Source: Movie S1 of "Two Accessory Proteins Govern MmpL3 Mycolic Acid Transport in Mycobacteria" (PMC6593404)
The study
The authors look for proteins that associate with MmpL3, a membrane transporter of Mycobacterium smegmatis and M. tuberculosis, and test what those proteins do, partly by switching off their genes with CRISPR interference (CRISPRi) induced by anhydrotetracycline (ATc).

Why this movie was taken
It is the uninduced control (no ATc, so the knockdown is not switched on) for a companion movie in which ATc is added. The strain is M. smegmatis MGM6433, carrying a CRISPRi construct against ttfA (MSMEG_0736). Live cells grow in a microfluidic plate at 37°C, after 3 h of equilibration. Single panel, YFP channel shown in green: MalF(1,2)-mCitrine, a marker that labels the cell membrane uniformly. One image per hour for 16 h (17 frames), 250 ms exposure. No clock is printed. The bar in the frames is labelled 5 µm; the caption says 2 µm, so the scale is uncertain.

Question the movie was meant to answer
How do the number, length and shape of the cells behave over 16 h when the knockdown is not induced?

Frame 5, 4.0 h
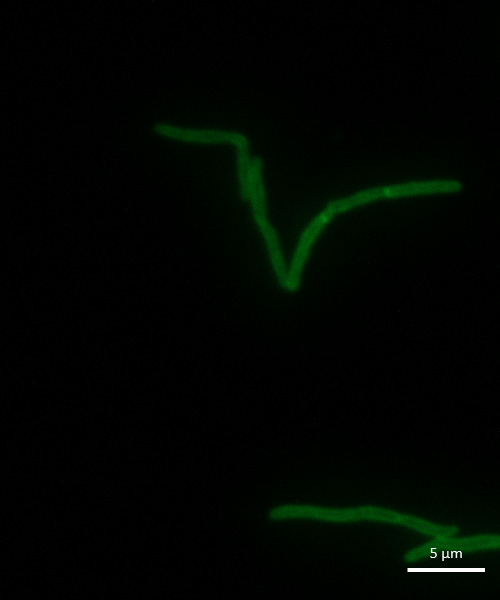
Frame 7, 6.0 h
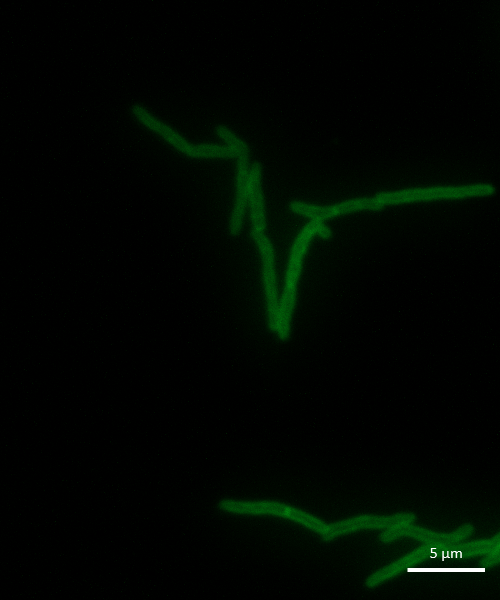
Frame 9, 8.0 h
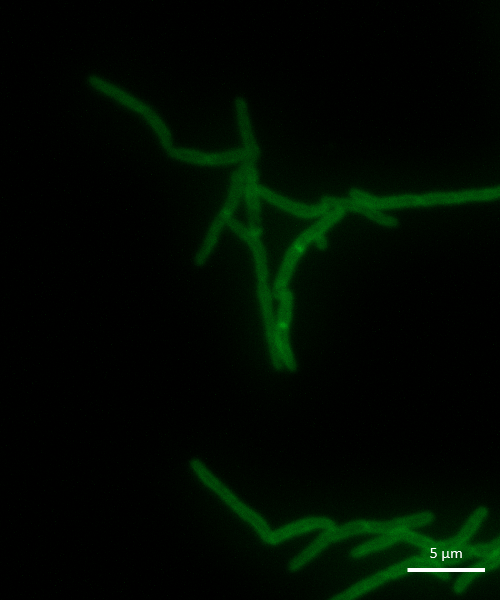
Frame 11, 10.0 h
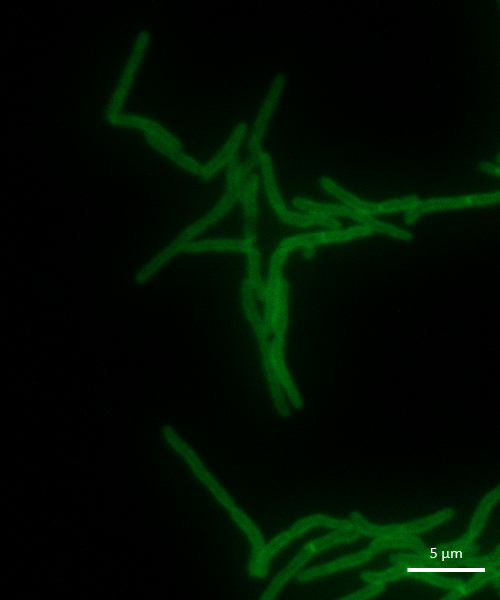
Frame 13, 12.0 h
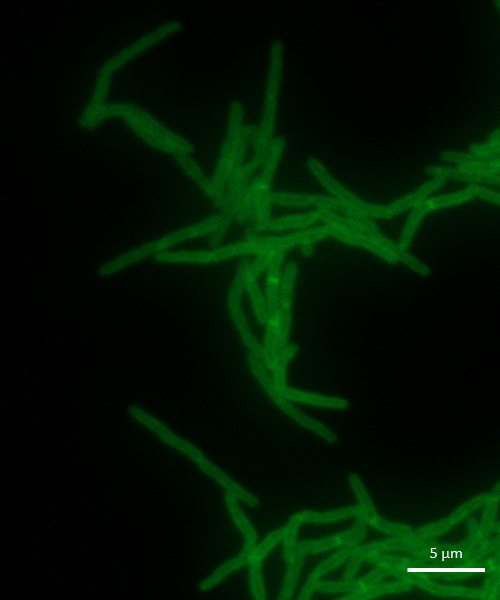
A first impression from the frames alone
Two closely spaced divisions probably cut off a minicell that never grows. At 4 h a bright MalF-mCitrine band and a separate step lie only about 1 µm apart in the right arm. The piece between them swings aside at 5-6 h and stays about 1.2 µm long to about 12 h, while neighbouring blunt ends lengthen by several micrometres. A similar short projection on the leftward rod at 15 h does lengthen by 16 h, so not every stub is inert. Known background: M. smegmatis lacks a classical Min system, so a septum close to a new pole is possible. Inference: the stub lacks a chromosome or a growth-competent pole. Since this is the uninduced strain, such events set a baseline for scoring misplaced septa after TtfA depletion.

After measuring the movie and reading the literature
A tiny bacterial piece that never grew
In one uninduced mycobacterial colony, one division site showed two membrane marks less than a micrometre apart and then left a tiny stub that did not lengthen for seven hours, although a full-sized cell nearby also failed to grow, so the reason is unknown.

Mycobacteria lengthen at their ends. A dividing rod normally gives two cells, each with one old and one new end, which snap into a V before growing on. The first reader saw one site in the uninduced control where a very small piece was left behind.

Three tests this claim needs cannot be run: whether the septa closed, whether the piece held DNA, and whether it had Wag31. Only a membrane marker was imaged, hourly. This is 1 event.

The observation holds. In the right arm there is a band at 2 h, a band plus a shoulder 0.60 µm apart at 3 h, and a bright band plus an outline step 0.70 µm apart at 4 h. Steady growth on both sides is obtained only if the step is the older division and the bright band came later. But two separate peaks were never resolved, and another line through the 3 h site showed just one band. At 5 h a blob lies beyond a constriction; at 6 h it has swung aside.

From 6 to 13 h the stub measured 0.93-1.06 µm in all eight frames. The same kind of measurement finds growth elsewhere: the sister's new pole at this site went from 1.38 to 3.65 µm in two hours, and the lower rod's own new end moved 0.5 to 4.2 µm past the stub (by eye). Fate at 16 h is unclear.

A minicell is the best reading, about 75%. A branch remains possible, because the stub's base is no brighter than the plain rod.

One measurement cuts against giving the stub a special cause. A normal-sized cell in the left arm, also bounded by two newborn ends, stayed at about 4.2-4.3 µm from 4 to 10 h and partly dimmed. Failing to grow is therefore not unique to the tiny piece; lack of a chromosome or of a competent pole, a long new-pole lag, and general arrest all remain open.

No other inert stub was seen at about nine sites followed by eye in this movie, and 0 of 1 other movie has a clear case, with crowding hiding much. No baseline rate can be drawn. Leaky knockdown is not excluded, though uninduced growth matches the non-targeting strain.

The source text passages and Figs 2 and 3 do not report it. Small and anucleate cells in control M. smegmatis are known: 18.4% at ≤2.25 µm and 1.6% without DNA. What remains is one followed history of a known kind of event, of modest interest.

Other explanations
1) Short branch or split new pole, continuous with the rod: about 15%. For: it stays fixed to the flank, and its base is no brighter than the rod. Against: the marks that precede it; buds in Δami1 elongate and were not seen in wild type. Not excluded.
2) Normal new-pole lag as sole cause: about 5%. For: the lag averages 2.9 ± 0.8 h and some poles start late; another cell with two new ends was flat for 6 h here. Against: 7 h is long, and both neighbours' new ends at the same site grew early.
3) General arrest or death of some cells in this field, rather than a minicell property: compatible with cut-off, and raised by; cannot be separated without a viability or DNA marker.
4) Tilt or projection of a longer cell: about 3%. Against: constant length over eight frames while it rotated with the rod.
5) Leaky CRISPRi as a contributor: no non-targeting movie available. Against: uninduced growth matches the non-targeting strain.

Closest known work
Nearest: PMC6007833 (opened by keyword): control M. smegmatis has 18.4% 'minicells' (≤2.25 µm) and 1.6% anucleate cells, more when ParA/ParB are disturbed. Same: small cells in unperturbed controls. Differs: static counts, looser cut-off. What is left as new is only one followed history, of one double mark and its stub.
PMC10714820 (opened): 0.6% anucleate in wild type, about 31% without ParA, with misplaced division; no piece followed in the passages read.
PMC8151439 (opened): 20-30% of septating cells divide 11-30% off centre; their short cells go on to divide.
PMC6978421 (opened): new-pole lag 2.9 ± 0.8 h.
PMC5430687 (opened): buds in Δami1 that grow; not seen in wild type.
PMC3438161 (opened, keywords gave no match; abstract only): septum placed accurately.
PMC10482377 (opened): proposes mycobacterial MinD homologues, so 'no Min system' needs qualifying.

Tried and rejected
Withdrawn: the bright base as evidence for a septum (failed against plain rod); the statement that no other compartment was inert (a 4.2-4.3 µm cell was). The 2 h band as the later septum needs uneven growth. A separate second peak at 3 h was not found; rod noise away from septa has SD 2.1-2.7 grey levels and maximum 4.2, but the shoulder itself was not scored on that scale. The 1 h profile used a wrong line and was discarded. The lower-right side-stub control was ambiguous. No clear repeat in the ATc movie; crowding limits the search.

